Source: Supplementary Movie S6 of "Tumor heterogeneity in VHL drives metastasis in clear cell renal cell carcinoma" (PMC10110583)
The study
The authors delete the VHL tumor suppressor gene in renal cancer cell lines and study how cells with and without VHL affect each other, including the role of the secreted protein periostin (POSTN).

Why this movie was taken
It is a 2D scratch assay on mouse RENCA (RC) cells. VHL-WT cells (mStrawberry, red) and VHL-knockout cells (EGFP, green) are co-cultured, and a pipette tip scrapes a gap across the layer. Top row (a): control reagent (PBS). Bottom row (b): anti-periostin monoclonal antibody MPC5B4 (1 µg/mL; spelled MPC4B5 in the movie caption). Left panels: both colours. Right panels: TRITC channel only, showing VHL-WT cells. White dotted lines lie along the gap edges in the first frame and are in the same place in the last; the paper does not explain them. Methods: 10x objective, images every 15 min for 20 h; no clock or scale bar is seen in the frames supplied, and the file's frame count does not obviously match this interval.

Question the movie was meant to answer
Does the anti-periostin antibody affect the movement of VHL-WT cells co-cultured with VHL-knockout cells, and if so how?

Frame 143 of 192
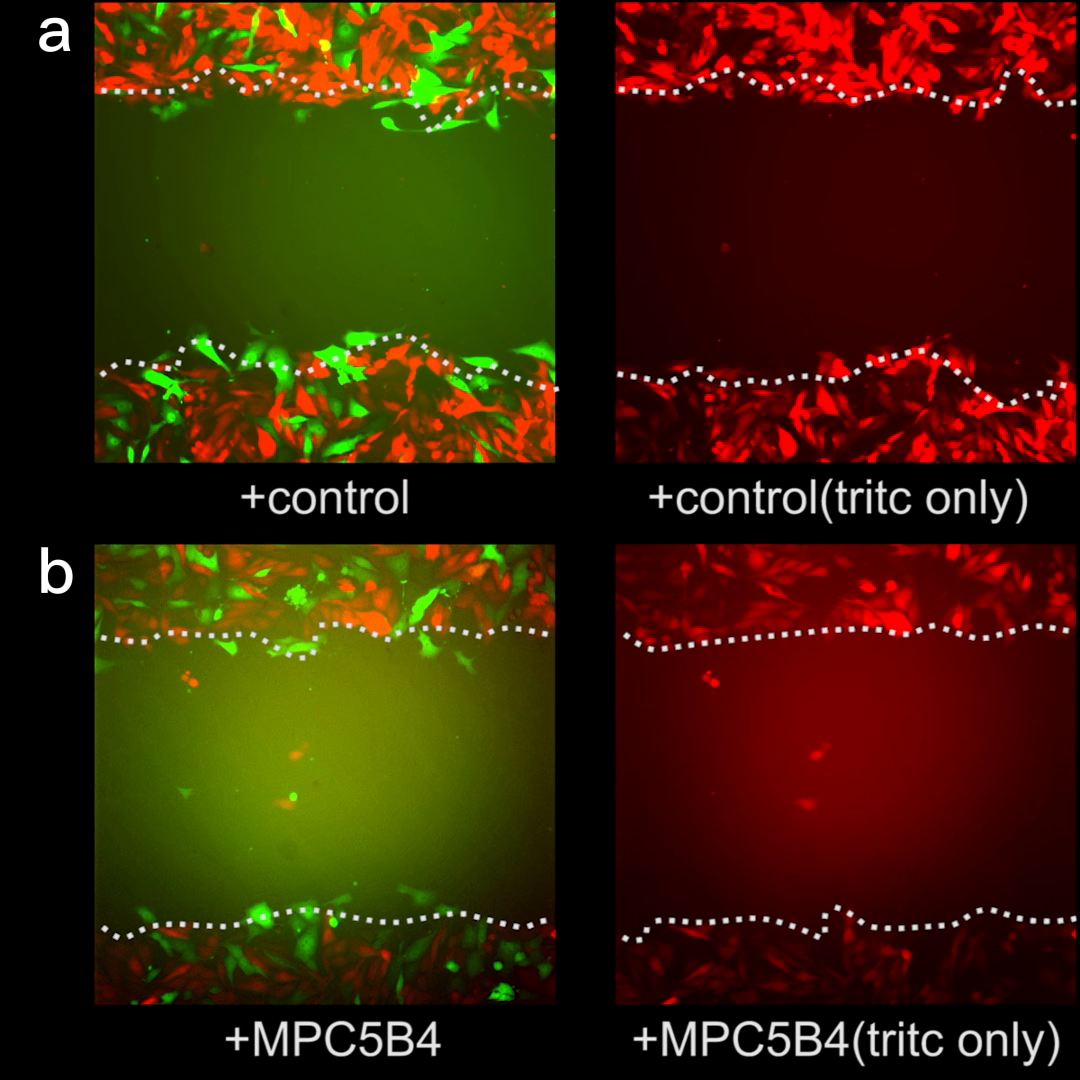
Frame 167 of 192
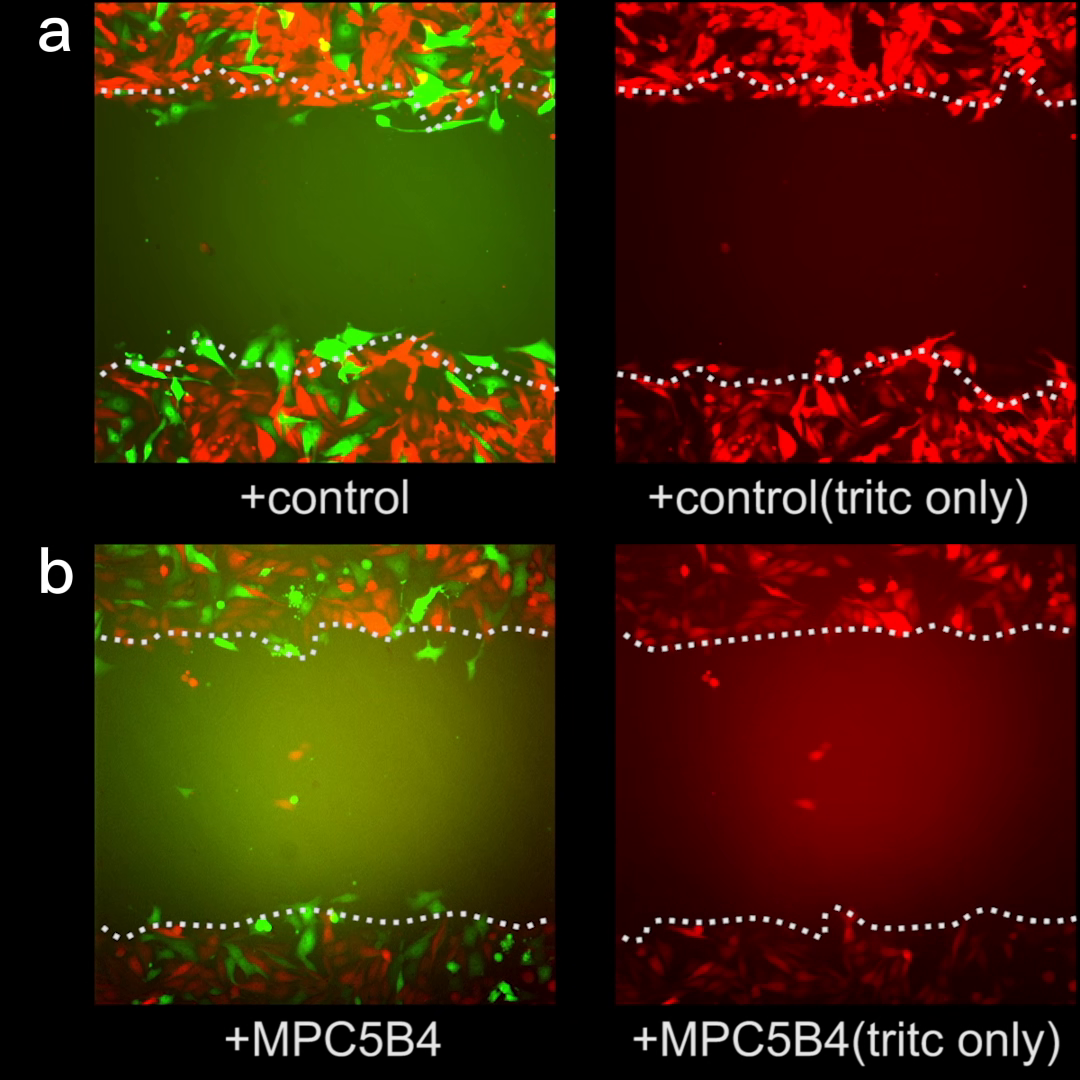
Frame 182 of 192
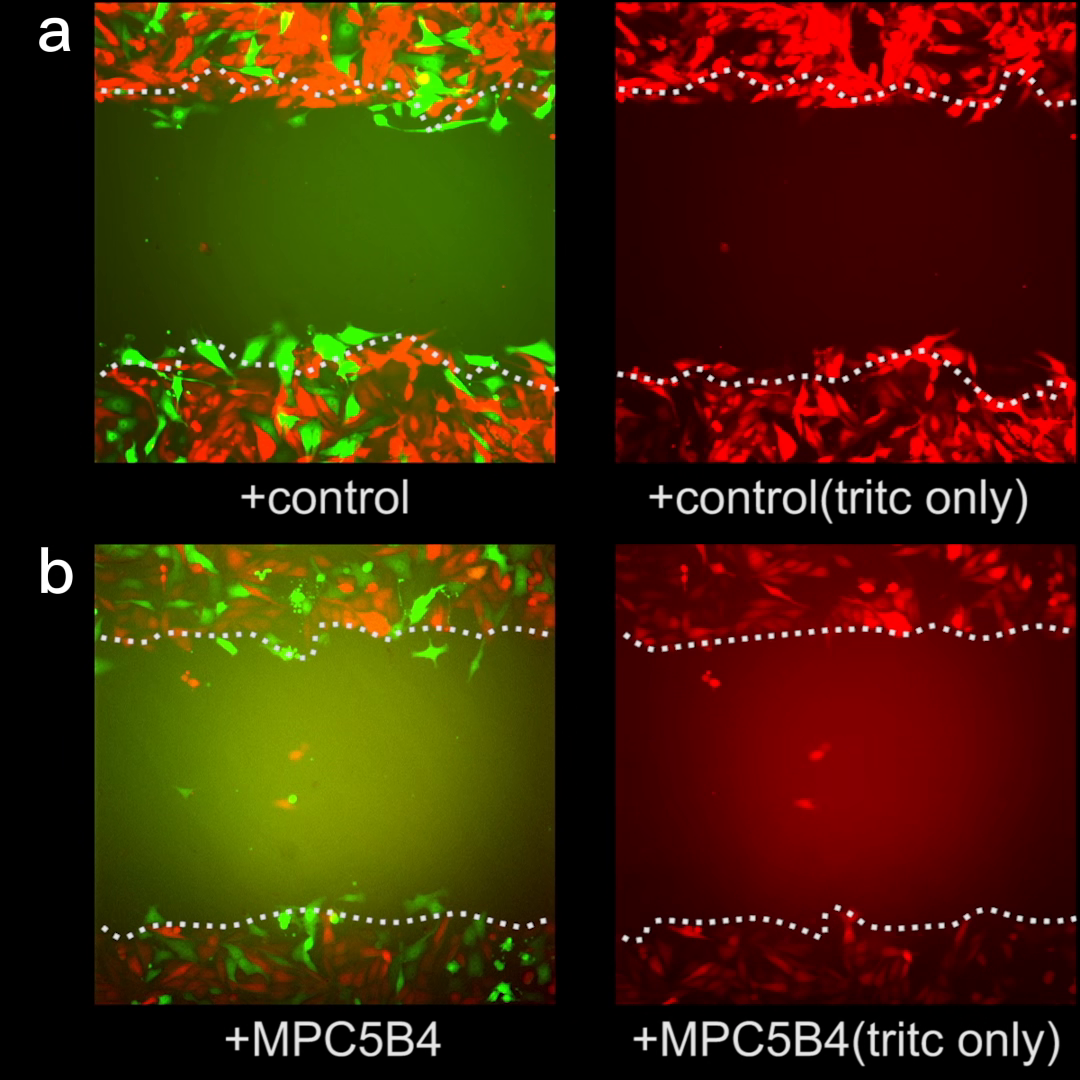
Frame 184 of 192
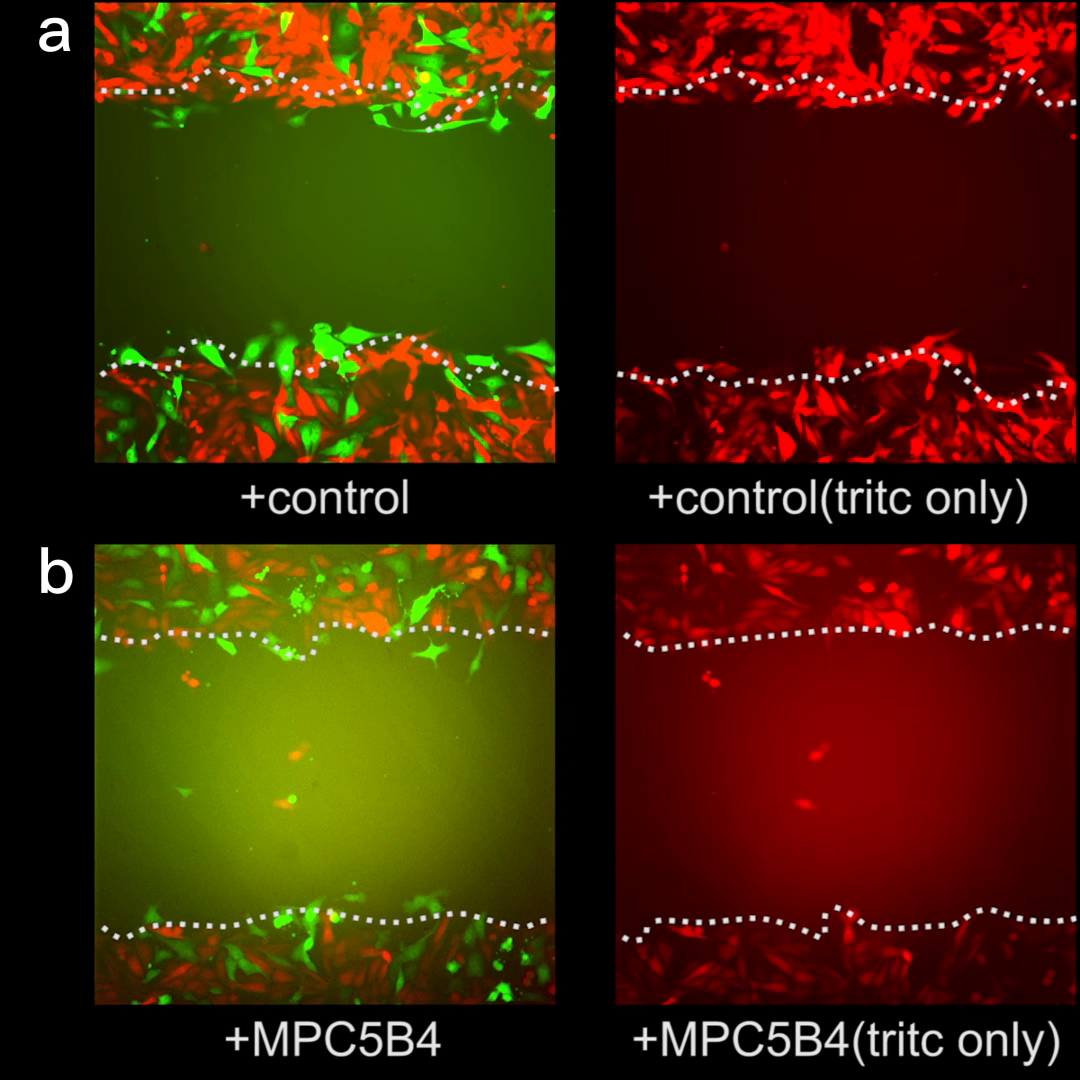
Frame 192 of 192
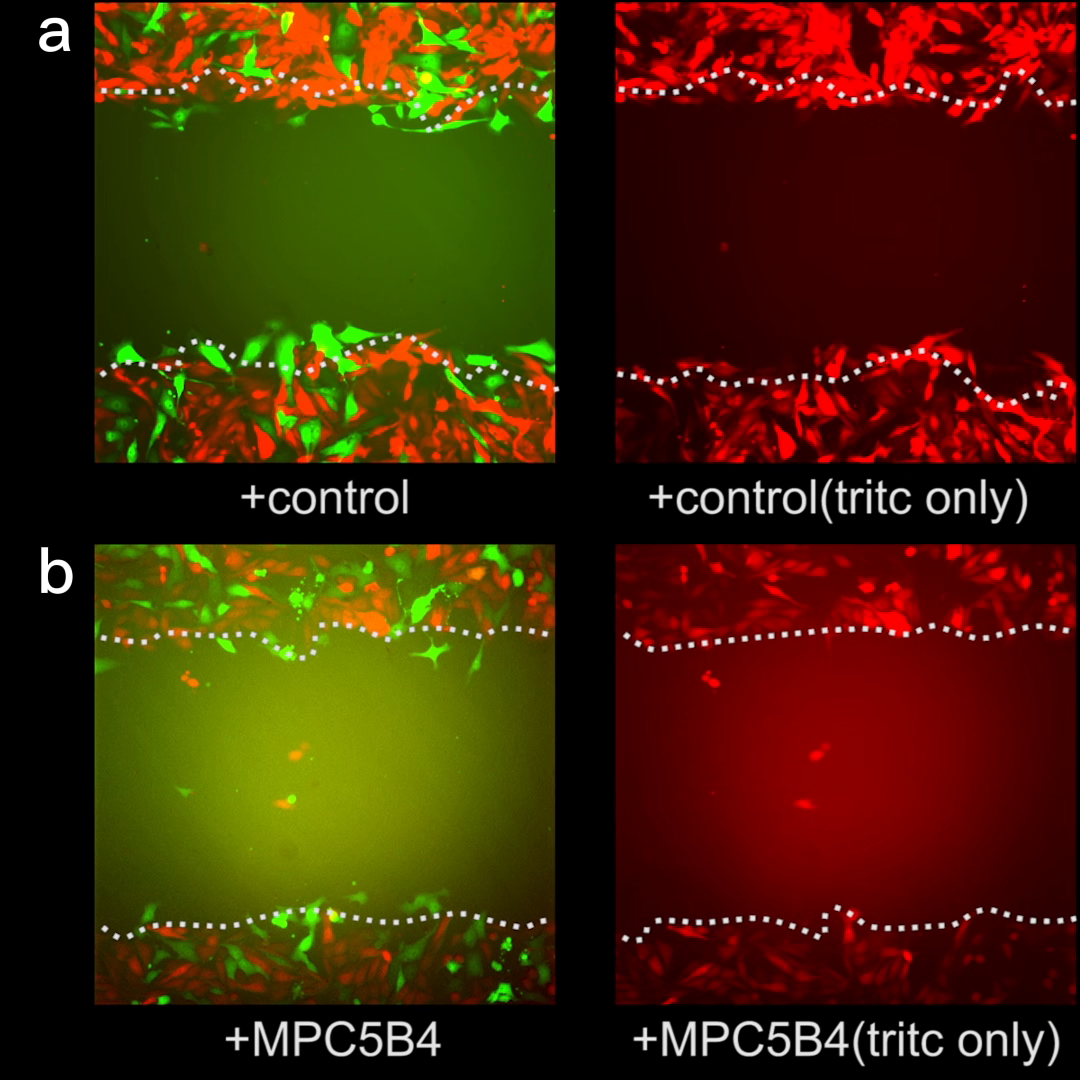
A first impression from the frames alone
Transient ring-rimmed lobe on a knockout cell: circular ruffle, possibly macropinocytic. Seen: the cell changes from a broad outline to a lobe with a bright curved rim by frame 184, the lobe reaches farther at 186, and the rim is gone by 192 with the cell still holding some ground. Earlier notes read this as an ordinary leading-edge ruffle. Established: closed circular ruffles can form macropinosomes and are triggered by growth-factor and Ras/PI3K signalling. Inference: the near-closed rim and its quick disappearance would also fit a circular ruffle that takes up fluid, not only a step of crawling. Cytosolic EGFP shows thickness only, so a bleb or a fold remains possible.

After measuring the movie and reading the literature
A brief ring-shaped flap on one knockout cell
In one of the cells lacking VHL at a scratch edge, a bright-rimmed flap appeared in two successive images and was then gone; it is probably an ordinary crawling ruffle, and the movie cannot show whether it swallowed fluid.

What the claim needs comes first: an actin or membrane marker, labelled fluid, images every few seconds, and a knockout-WT comparison. None can be had from this file. Macropinocytosis is therefore untested, and everything below concerns one event on one cell.

The structure is seen. The foremost EGFP knockout cell of a lower control cluster has a plain front until frame 183, a lobe with a bright rim and dimmer centre at 184, a larger ring at 186, and a solid lobe from 189. An enclosed-basin measurement finds nothing at the site in frames 165-183, then basins of 7 and 32 pixels, 32 and 57 grey levels deep, then nothing. The file repeats each acquisition two or three times, with about 80 acquisitions in all, so the ring is two images, nominally lasting 15 to 45 minutes. The first is faint, and the smoothed detectors missed it. Its onset also falls on a step in brightness, sharpness and scene change, so timing there is unsafe. The step cannot explain a ring that changes and vanishes at steady settings.

The first reader missed beads ahead of the same front at 177-181. The front then advances about 26 micrometres and gives back about 7 (scale borrowed from Movie S1). Protrusion with partial retention is normal crawling, so I favour an ordinary ruffle or folded lamella, about 55%.

One measurement cuts against that reading. I had taken the raised floor of the hole as a thin sheet of cytoplasm, yet some gaps between other cells also pass that test. Arms curling round a real gap therefore keep about 20%. A closing, fluid-engulfing cup keeps about 15%: no vacuole is seen afterwards, but the saturated cell body could hide one. A bleb fits poorly because its centre should be bright.

I found no convincing second case in the four other movies opened, with an unspecific detector, only some hits inspected, and S4a apparently the same recording as S5a. This is weak evidence of rarity and no evidence about VHL or the antibody.

The source paper reports migration speed; Fig. 5g and the text and supplement searched do not describe the event. The nearest paper opened links HIF, and a VHL inhibitor, to macropinocytosis in liver cancer cells, and ring-shaped ruffles are described in a review. What is left as new is a single sighting in a VHL-knockout RENCA cell. Fast actin and dextran imaging of knockout and WT edge cells would decide it.

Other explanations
(1) Two arms of the cell, or the cell and the bead, curl round and enclose a gap: about 20%. FOR: a bead lies directly ahead at 179-181; the other enclosed S6 basins I inspected in close-up were such gaps, some with floors also above background; blur can lift a small gap's floor. AGAINST: the 184 floor is 96 levels up and it lies within one cell's lobe, but that hole is tiny. (2) Circular ruffle or cup that closes and takes up fluid (first reader): about 15%. FOR: closed rim, dim centre, ring gone by the next acquisition. NOT TESTABLE: closure and uptake. AGAINST: no vacuole seen at 189-191, though the saturated body could hide one; it sits on the advancing tip; hole about 19 x 9 um is large for a macropinocytic cup. (3) Bleb or bleb cluster: about 7%. FOR: small beads before and after. AGAINST: cytosolic EGFP in a bleb should be brightest at its centre; lobe about 35 um wide. (4) Display, compression or focus artefact: about 3%. FOR: disturbance at 184. AGAINST: shape changes again at stable settings and values persist through repeated frames.

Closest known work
Nearest opened: PMC8854584 (passages): HIF-1/EHD2-driven ruffling and macropinocytosis in liver cancer; the VHL inhibitor VH-298, like DMOG, induced dextran uptake in normoxia. SAME: loss of VHL function linked to uptake. DIFFERENT: liver cells, dextran assay; here one VHL-knockout RENCA cell with no uptake marker. PMC11507850 (opened, passages): review of linear leading-edge and closed circular ruffles in motility and macropinocytosis; SAME shapes; no VHL-knockout RENCA in the passages read. Abstract or opening only, not opened: PMC8355319 (several ruffle morphologies make macropinosomes), PMC10212538 (cups arise from lamellipodial ruffles), PMC5481797 and PMC9264614 (circular dorsal ruffles). LEFT AS NEW: only that a ring-rimmed lobe was seen once on a VHL-knockout RENCA cell. The searches for VHL or periostin with ruffling or macropinocytosis showed no report in VHL-null renal cells, but they were limited.

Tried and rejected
Enclosed-basin detector: green hits in S6 were 9 control and 3 antibody; rejected as an antibody effect because the close-ups in a check show mostly gaps between cells and the panels differ in haze and brightness. Requiring newly covered ground left 9 control and 2 antibody green hits; only 1 of these 11 (the ring at 186) has a floor above the gap, but the same filter missed the 184 stage. S5a had 4 candidates with floors 5-11 or more above the gap; strips and a close view show pockets between neighbouring cells or cells behind the edge. S1 and S7 strips gave no clear ring, at low resolution. Knockout against WT rates abandoned: the red detector gave 66 and 50 hits in S6a from haze, overlap and compression. Focus/exposure step at 184 tested as the cause: insufficient. Actin, dextran uptake, closure and inhibitor tests cannot be run on this file; no tool calls remain.

